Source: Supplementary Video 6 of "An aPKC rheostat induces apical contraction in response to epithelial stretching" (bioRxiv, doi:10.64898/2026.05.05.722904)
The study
The authors culture Drosophila egg chambers outside the fly and reduce the activity of aPKC (atypical protein kinase C) to different degrees, asking how its substrates and the shape of the follicle cells respond. The follicle cells form the epithelium surrounding the germline (nurse cells and oocyte); their apical side faces the germline. Yurt is one of the aPKC substrates.

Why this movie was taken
A living egg chamber was treated with 2 µM CRT90, an aPKC inhibitor, five times less than the 10 µM used in other experiments, to lower aPKC activity more gradually. GFP-Yurt is Yurt tagged with GFP at its own gene and shows where Yurt is. The caption calls it green, but the frames are greyscale, so brighter means more GFP-Yurt. Single panel; the printed label gives protein and drug. One image every 5 min; no clock is printed, and the time between drug addition and the first frame is not stated. Scale bar 10 µm.

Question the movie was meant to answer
Does the distribution of Yurt in the follicle cells change during gradual aPKC inhibition, and if so, where and when?

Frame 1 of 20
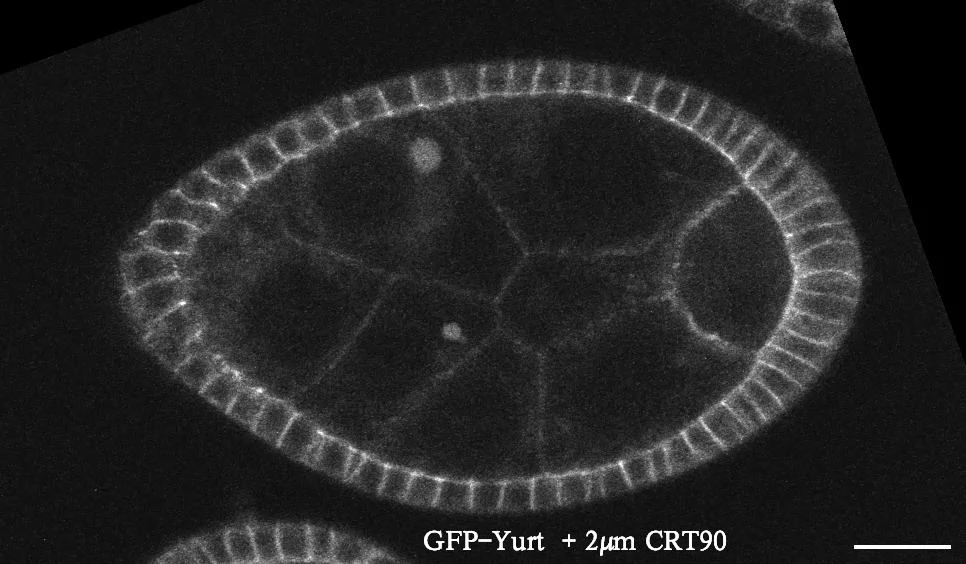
This is a mid-oogenesis egg chamber, probably around stage 7: nurse cells and a posterior oocyte are enclosed by a single layer of follicle cells whose apical sides face the germline. From other work, apical aPKC phosphorylates Yurt, a FERM-domain protein, and so keeps it off the apical domain; when aPKC is blocked in follicle cells Yurt accumulates apically, which needs Crumbs, and apical Yurt promotes myosin-driven constriction (PMC8282337). On the lateral membranes Yurt supports that domain. Partial inhibition with CRT90 tests how much aPKC activity the exclusion needs. If it fails, Yurt should spread onto the apical membrane, and narrowing of the apical ends might follow.

The epithelium is still intact, one cell thick and regular, with taller cells around the oocyte. GFP-Yurt outlines the lateral membranes, is weak basally and leaves the nuclei dark. The germline-facing boundary also carries signal: beside the nurse cells it is about as bright between corners as the lateral membranes, and patchy, while beside the oocyte it is stronger. That line cannot simply be read as apical Yurt, because the germline also carries GFP-Yurt, visible on nurse cell borders and the oocyte's anterior membrane, and the two apposed membranes are not resolved. Since the drug may already be acting, this frame is a starting reference rather than a proven untreated state.

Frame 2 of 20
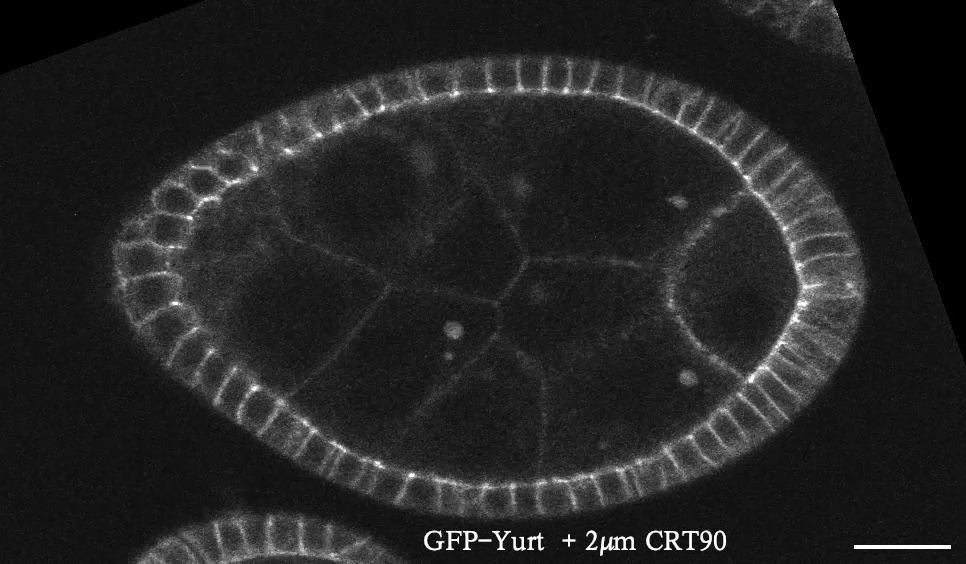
Yurt may be starting to accumulate at the apical ends of the follicle cells, while the epithelium keeps its architecture. Bright GFP-Yurt spots now mark the apical-lateral corners of many cells, including along the nurse cells, where they were sparser before, and the boundary beside the oocyte is brighter and more beaded. Yurt still lines the lateral membranes, so there is no wholesale move from lateral to apical.

If this persists, a likely explanation is that weakened aPKC phosphorylation lets Yurt stay on the cortex near the junctions, at the edge of the apical domain, before it spreads across it. One interval cannot establish that: a different set of follicle cells and germline bodies is in focus, so the optical section has shifted, and the germline's own Yurt still contributes to the boundary. The cells remain in one layer with no clear change in height, so any change in Yurt precedes visible loss of shape.

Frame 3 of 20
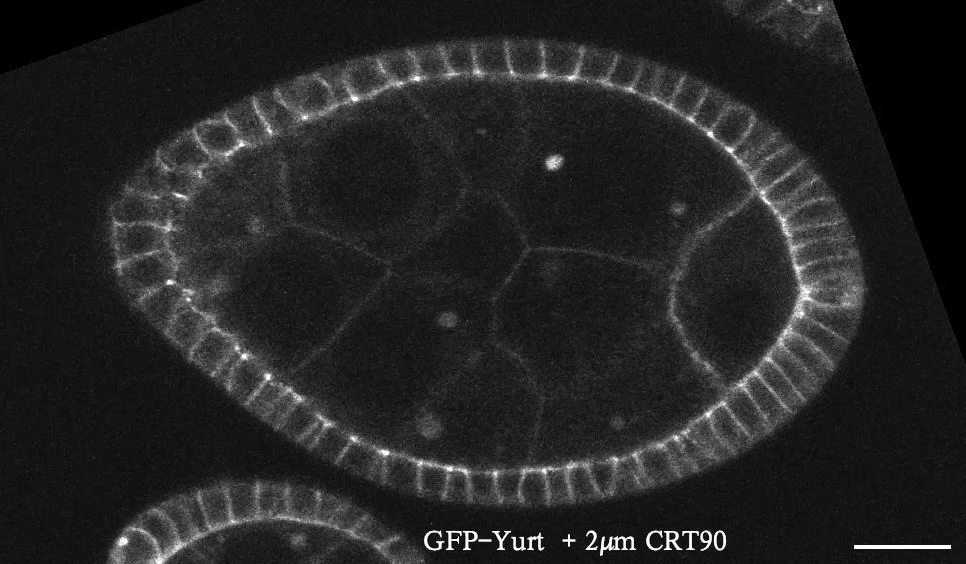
The apical-lateral enrichment of Yurt has lasted a second interval, so it is unlikely to be a one-frame fluctuation, but it has grown little. Bright GFP-Yurt spots still mark many corners where follicle cells meet the germline. Between some corners in the anterior epithelium, and beside the oocyte, the apical boundary reads as a nearly continuous line. That is what early spread of Yurt from the junctional edge onto the apical cortex would look like as aPKC activity falls, but similar stretches were already present, and on the nurse cell flanks the membrane between corners is on average no brighter than at the start, so I would not call it spreading yet.

Lateral membranes still carry Yurt, though they have dimmed by roughly a sixth since the first frame. Nurse cell borders have dimmed a little too, so this could be a general loss such as bleaching rather than Yurt leaving the lateral side. Different follicle cell profiles and germline bodies are in view again, from focal drift or possibly egg chamber rotation, so single cells cannot be compared. The epithelium remains one regular layer, showing no loss of shape so far.

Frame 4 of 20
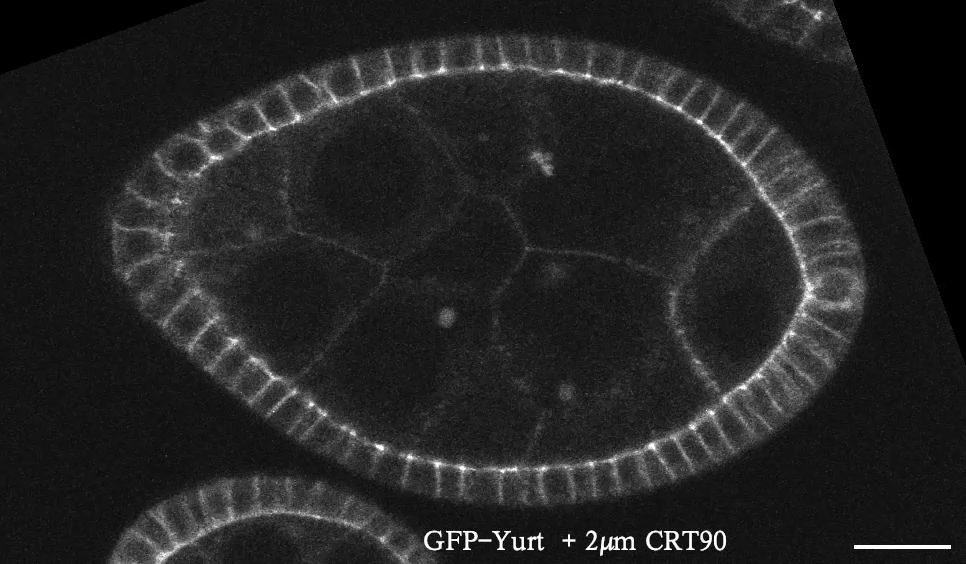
Yurt is now strongest at the apical-lateral corners, about a fifth brighter than at the start on both nurse cell flanks, and is beginning to fill the membrane between them in places. Along one flank beside the middle nurse cells the apical boundary has brightened between corners, so a more continuous line joins neighbouring junctions. Further toward the anterior the change is slight: Yurt links some neighbouring corners in a short bright stretch, but other cells there still show separate spots with dimmer membrane between. The boundary next to the oocyte remains nearly continuous, as before. The remaining aPKC activity may still limit Yurt on much of the anterior apical surface, or too little time may have passed; these frames cannot separate the two.

Lateral membranes remain well outlined, but on average they are no brighter than before and have slipped a little further below the start. Follicle cell profiles have changed while the much larger nurse cells keep nearly the same borders, which a shift of a few micrometres could explain, by focal drift or egg chamber rotation. The epithelium remains one regular layer, so its architecture still tolerates this level of inhibition.

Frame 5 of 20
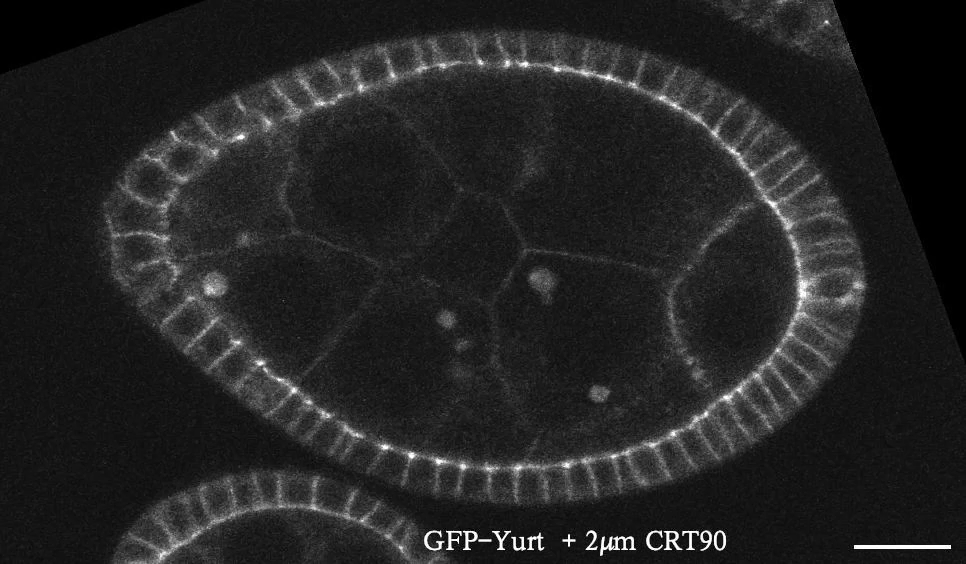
Yurt holds its line beside the middle nurse cells, where one flank already reads as nearly continuous from corner to corner, but its pattern toward the anterior is mixed. At the anterior pole a few follicle cells now carry GFP-Yurt along much of their germline-facing side, including one whose apical membrane bulges as a short curved cap, where the previous frame showed only diffuse patches. Further along one anterior flank the change runs the other way: the stretch that joined neighbouring corners is now separate bright spots with dimmer membrane between. A steady loss of aPKC exclusion should not produce both, so much of the anterior difference probably reflects a new optical section through different cells. Fresh round bodies inside the nurse cells also fit a shift in depth, though such bodies could move.

Beside the oocyte the boundary stays nearly continuous. Lateral membranes still show Yurt but are now about a quarter dimmer than at the start, more than the nurse cell borders have lost, so Yurt may be leaving the lateral side while the apical side keeps its share. The cells hold their single layer and height, so at this dose shape is still maintained.

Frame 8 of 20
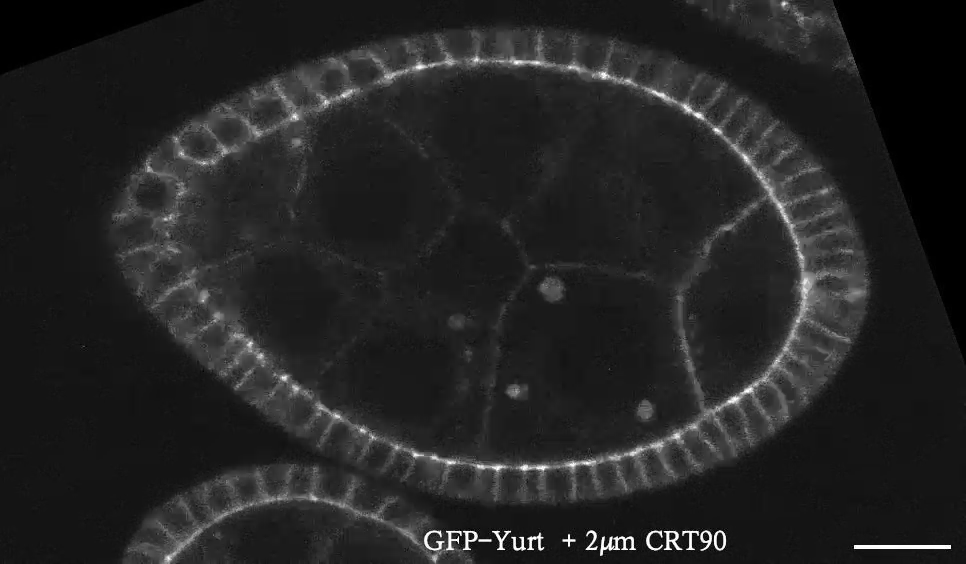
Yurt's balance has shifted further toward the apical side, now mainly because the lateral membranes are losing it. Along the flanks beside the middle nurse cells GFP-Yurt forms a mostly continuous line linking corner to corner, about as bright as at frame 5, while the lateral membranes have dimmed steadily to about a third below the start. Corners there are now about three times as bright as the lateral membranes, against about 1.6 times at the beginning. Several cells near the anterior pole carry Yurt around rounded, germline-facing caps. Yurt is therefore probably redistributing rather than simply being added apically, as expected if residual aPKC can no longer phosphorylate enough of it to exclude it.

The evidence is still partial: bleaching would dim every membrane, though it would not spare the apical line, and germline Yurt contributes to the boundary. The oocyte's anterior membrane is no brighter than before, so a general rise in germline Yurt is unlikely to explain the line. Some anterior gaps remain. The epithelium stays one layer without clear height loss; the rounded anterior caps might be early apical doming, but different cells in section could look the same.

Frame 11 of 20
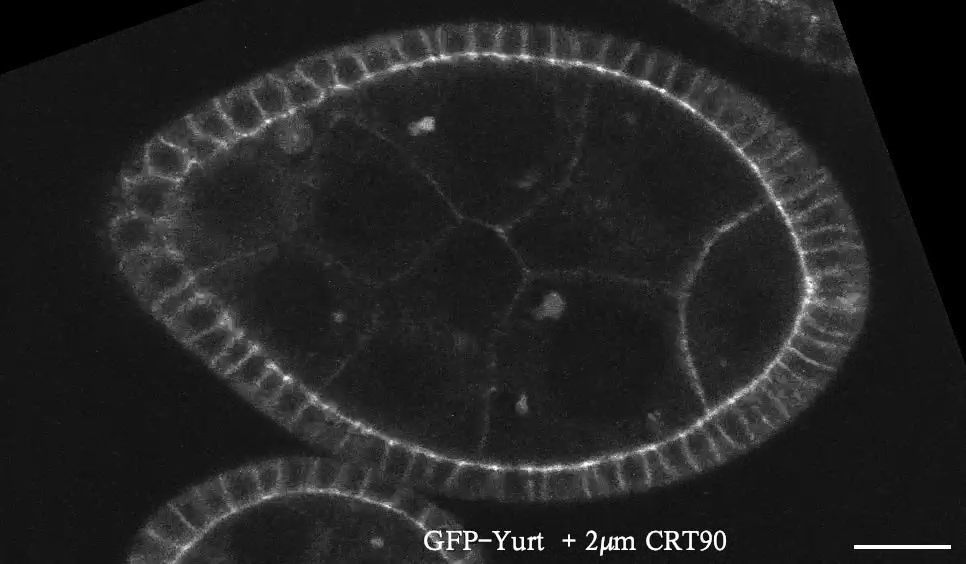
Yurt keeps its place along the apical boundary over these 15 minutes, which supports an advance across the apical domain rather than a passing fluctuation. Along the flanks beside the nurse cells, GFP-Yurt still links corner to corner in a mostly continuous line, and several cells near the anterior carry it on their germline-facing side. Brighter spots persist at many corners, so apical Yurt is not yet uniform, as expected if residual aPKC still removes some of it.

Lateral membranes look crisp in many anterior cells and hazier in some posterior ones, but they have not recovered: they stay about a third dimmer than at the start, much as at frame 8. A sectioning effect should come and go as different cells pass through focus, so a real loss of lateral Yurt is the better reading. The apical-to-lateral balance barely moved in this interval, a pause after the earlier shift. Germline Yurt still contributes to the boundary.

The rounded anterior caps have not become more pronounced, and the epithelium remains one layer of similar height. Apical Yurt at this level has not visibly disrupted cell shape.

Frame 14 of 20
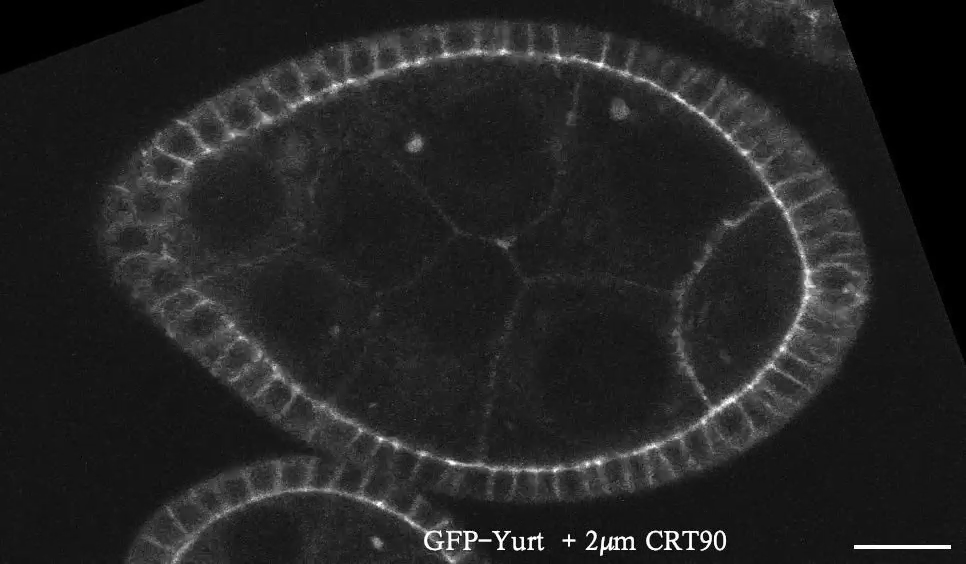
Yurt holds its apical position for another 15 minutes, more like slow creep than a switch. Along both anterior flanks GFP-Yurt still runs from corner to corner on the germline-facing side of most follicle cells, with brighter corners remaining. Lateral membranes are still visible but slightly dimmer again, so the balance keeps edging toward the apical side: the apical line is about as bright as 15 minutes earlier and the lateral pool smaller. Residual aPKC probably still displaces part of the apical pool, though germline Yurt on the apposed membrane could account for some of the line.

Cells at the anterior pole become hazier, but an anterior nurse cell nucleus comes into clearer view at the same time, so a change of section explains this better than lost polarity. The anterior flank is now fairly smooth apically, which weakens my suggestion at frame 8 that the rounded caps were early doming. The epithelium remains a single layer without clear height loss, so it still tolerates this redistribution.

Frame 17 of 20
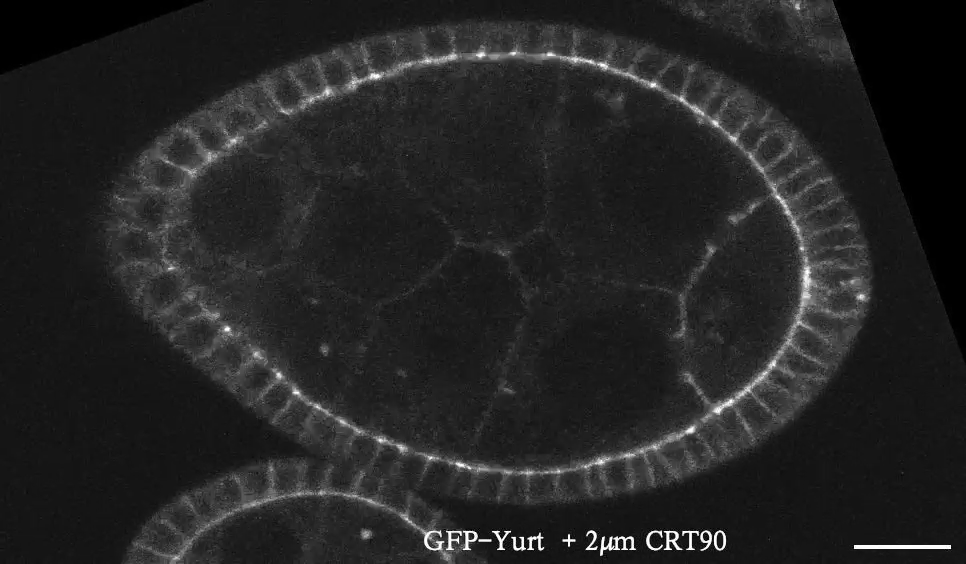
Yurt continues to shift slowly toward the apical side of the follicle cells. Beside the middle nurse cells the membrane between corners is now about twice as bright as the lateral membranes, up from about 1.7 times at frame 14, partly because the lateral membranes have dimmed further. On one anterior flank, however, GFP-Yurt has become more punctate, with bright corners and dimmer membrane between. The nurse cell borders also meet differently and the germline bodies have changed, so a new section explains this better than renewed exclusion.

The germline offers a useful comparison. Borders between nurse cells contain two germline membranes yet are much dimmer than the follicle-nurse cell boundary, so most of that line probably comes from follicle cells, unless germline Yurt is enriched there. Beside the oocyte this is less secure, because the oocyte's anterior membrane carries more Yurt than nurse cell borders. That membrane has also become beaded, with a clear interruption, over the last few images; Yurt may be clustering there, or the membrane may have tilted out of focus.

The epithelium holds one layer and its height, consistent with residual aPKC activity being enough to maintain shape so far.

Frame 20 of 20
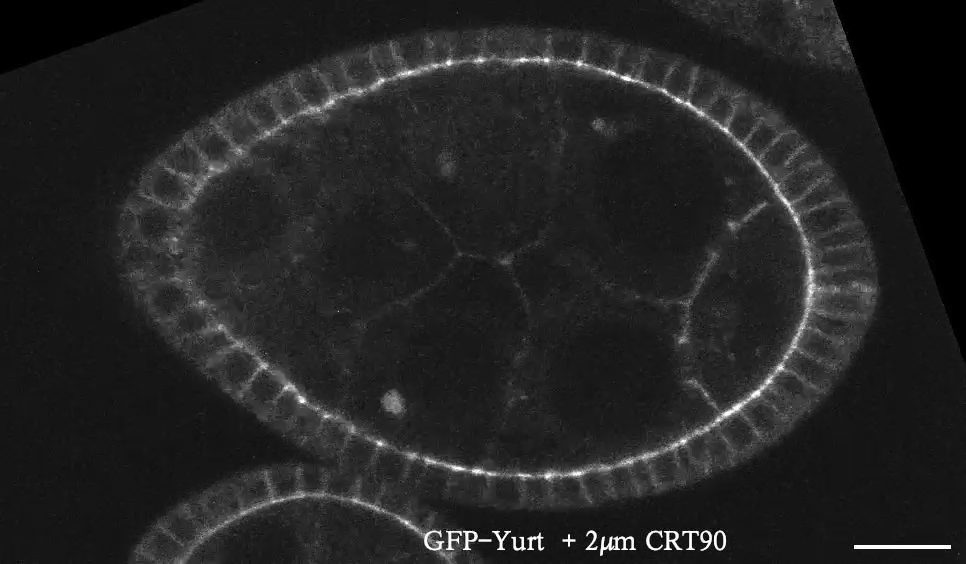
Yurt ends the movie more evenly spread over the apical side of the follicle cells. The anterior flank that looked punctate at frame 17 fills in over the next images, and beside the middle nurse cells and oocyte GFP-Yurt now forms a smooth, dominant line in which the corner spots stand out less. Between corners the apical side is roughly twice as bright as the lateral membranes along both flanks, where the two were about equal at the start, so the slow creep has continued to the end.

As aPKC phosphorylation falls, Yurt probably stays bound across more of the apical cortex. Lateral membranes remain visible but at little more than half their starting brightness. Nurse cell borders have lost only about a fifth, so bleaching or a hazier section can explain part of the lateral loss but not its full size, and neither would leave the apical line as bright as before or brighter. Yurt therefore appears to move from the lateral to the apical side, though this movie cannot trace individual molecules. The anterior pole stays too diffuse to judge.

The epithelium still keeps one layer, its height and its cell spacing 95 minutes after the first frame. Yurt's redistribution thus occurs without visible apical constriction, probably because the change at this dose is only partial.

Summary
Follicle cells normally use apical aPKC to phosphorylate Yurt and exclude it from the germline-facing membrane, confining it largely to lateral membranes. Here CRT90 partly inhibits that kinase. At 0 min GFP-Yurt outlines the lateral membranes; the apical boundary is patchy and about equally bright beside the nurse cells, and stronger beside the oocyte. Over the first 15 min bright spots build at the apical-lateral corners, becoming about a fifth brighter. From about 15-20 min Yurt fills in between corners along the middle nurse cell flanks, while the anterior flanks follow later and less evenly. From the first intervals the lateral membranes also dim, by about a third at 35 min and nearly half at 95 min, while the apical line holds or brightens and ends smooth and dominant. Nurse cell borders lose only about a fifth, so bleaching or drift alone does not explain this; Yurt appears to redistribute from lateral to apical. The epithelium stays one layer with unchanged height and cell spacing, so Yurt moves without visible apical constriction, probably because inhibition is only partial.

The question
Yes: Yurt becomes enriched on the apical side of the follicle cells, first at the junctional corners and then between them, while it declines laterally. Between corners, the apical side rises from about equal to the lateral membranes to about 1.8 times them on the anterior flanks and 2.3 times on the middle flanks. The shift is fastest in the first 20-35 min, nearly pauses around 35-65 min, then creeps on to the end.

A neighbouring egg chamber has an apical line from its first clear view, and its lateral membranes also fade, which agrees. At 10 µM in the same study, the same shift goes much further within 30 min, so 2 µM looks like a slower, partial version. The movie answers where well and when only relative to the first frame: drug addition is untimed, the section drifts, germline Yurt lies against the same boundary, and no untreated control is shown. The anterior pole is too diffuse to judge.

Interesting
Yurt marks apical-lateral corners before it fills the apical side, and egg chambers under compression in the same study show the same order. It may enter from the junctional edge, or aPKC may fail there first. I am fairly confident in the order, not the mechanism. Face-on imaging with a junction marker, plus photoconversion of lateral Yurt, could test it.

From other work, apical Yurt needs Crumbs and promotes myosin-driven constriction (PMC8282337), yet these cells do not narrow. Apical Yurt may be below the level needed, or the response may lag. Imaging Yurt with myosin across CRT90 doses would tell.

Cells beside the oocyte have a nearly continuous line from the start, whereas anterior cells gain it later. Regional aPKC activity or drug response may differ, but oocyte Yurt could explain this, so confidence is low. Tagging Yurt only in follicle cells, with and without drug, would separate these.

The oocyte's anterior membrane carries more Yurt than most nurse cell borders; it dims early and becomes beaded and interrupted from about 70 min. Germline Yurt might also respond to aPKC, although sectioning or bleaching could contribute. Germline-only tagging, z-stacks and germline aPKC depletion could test it.

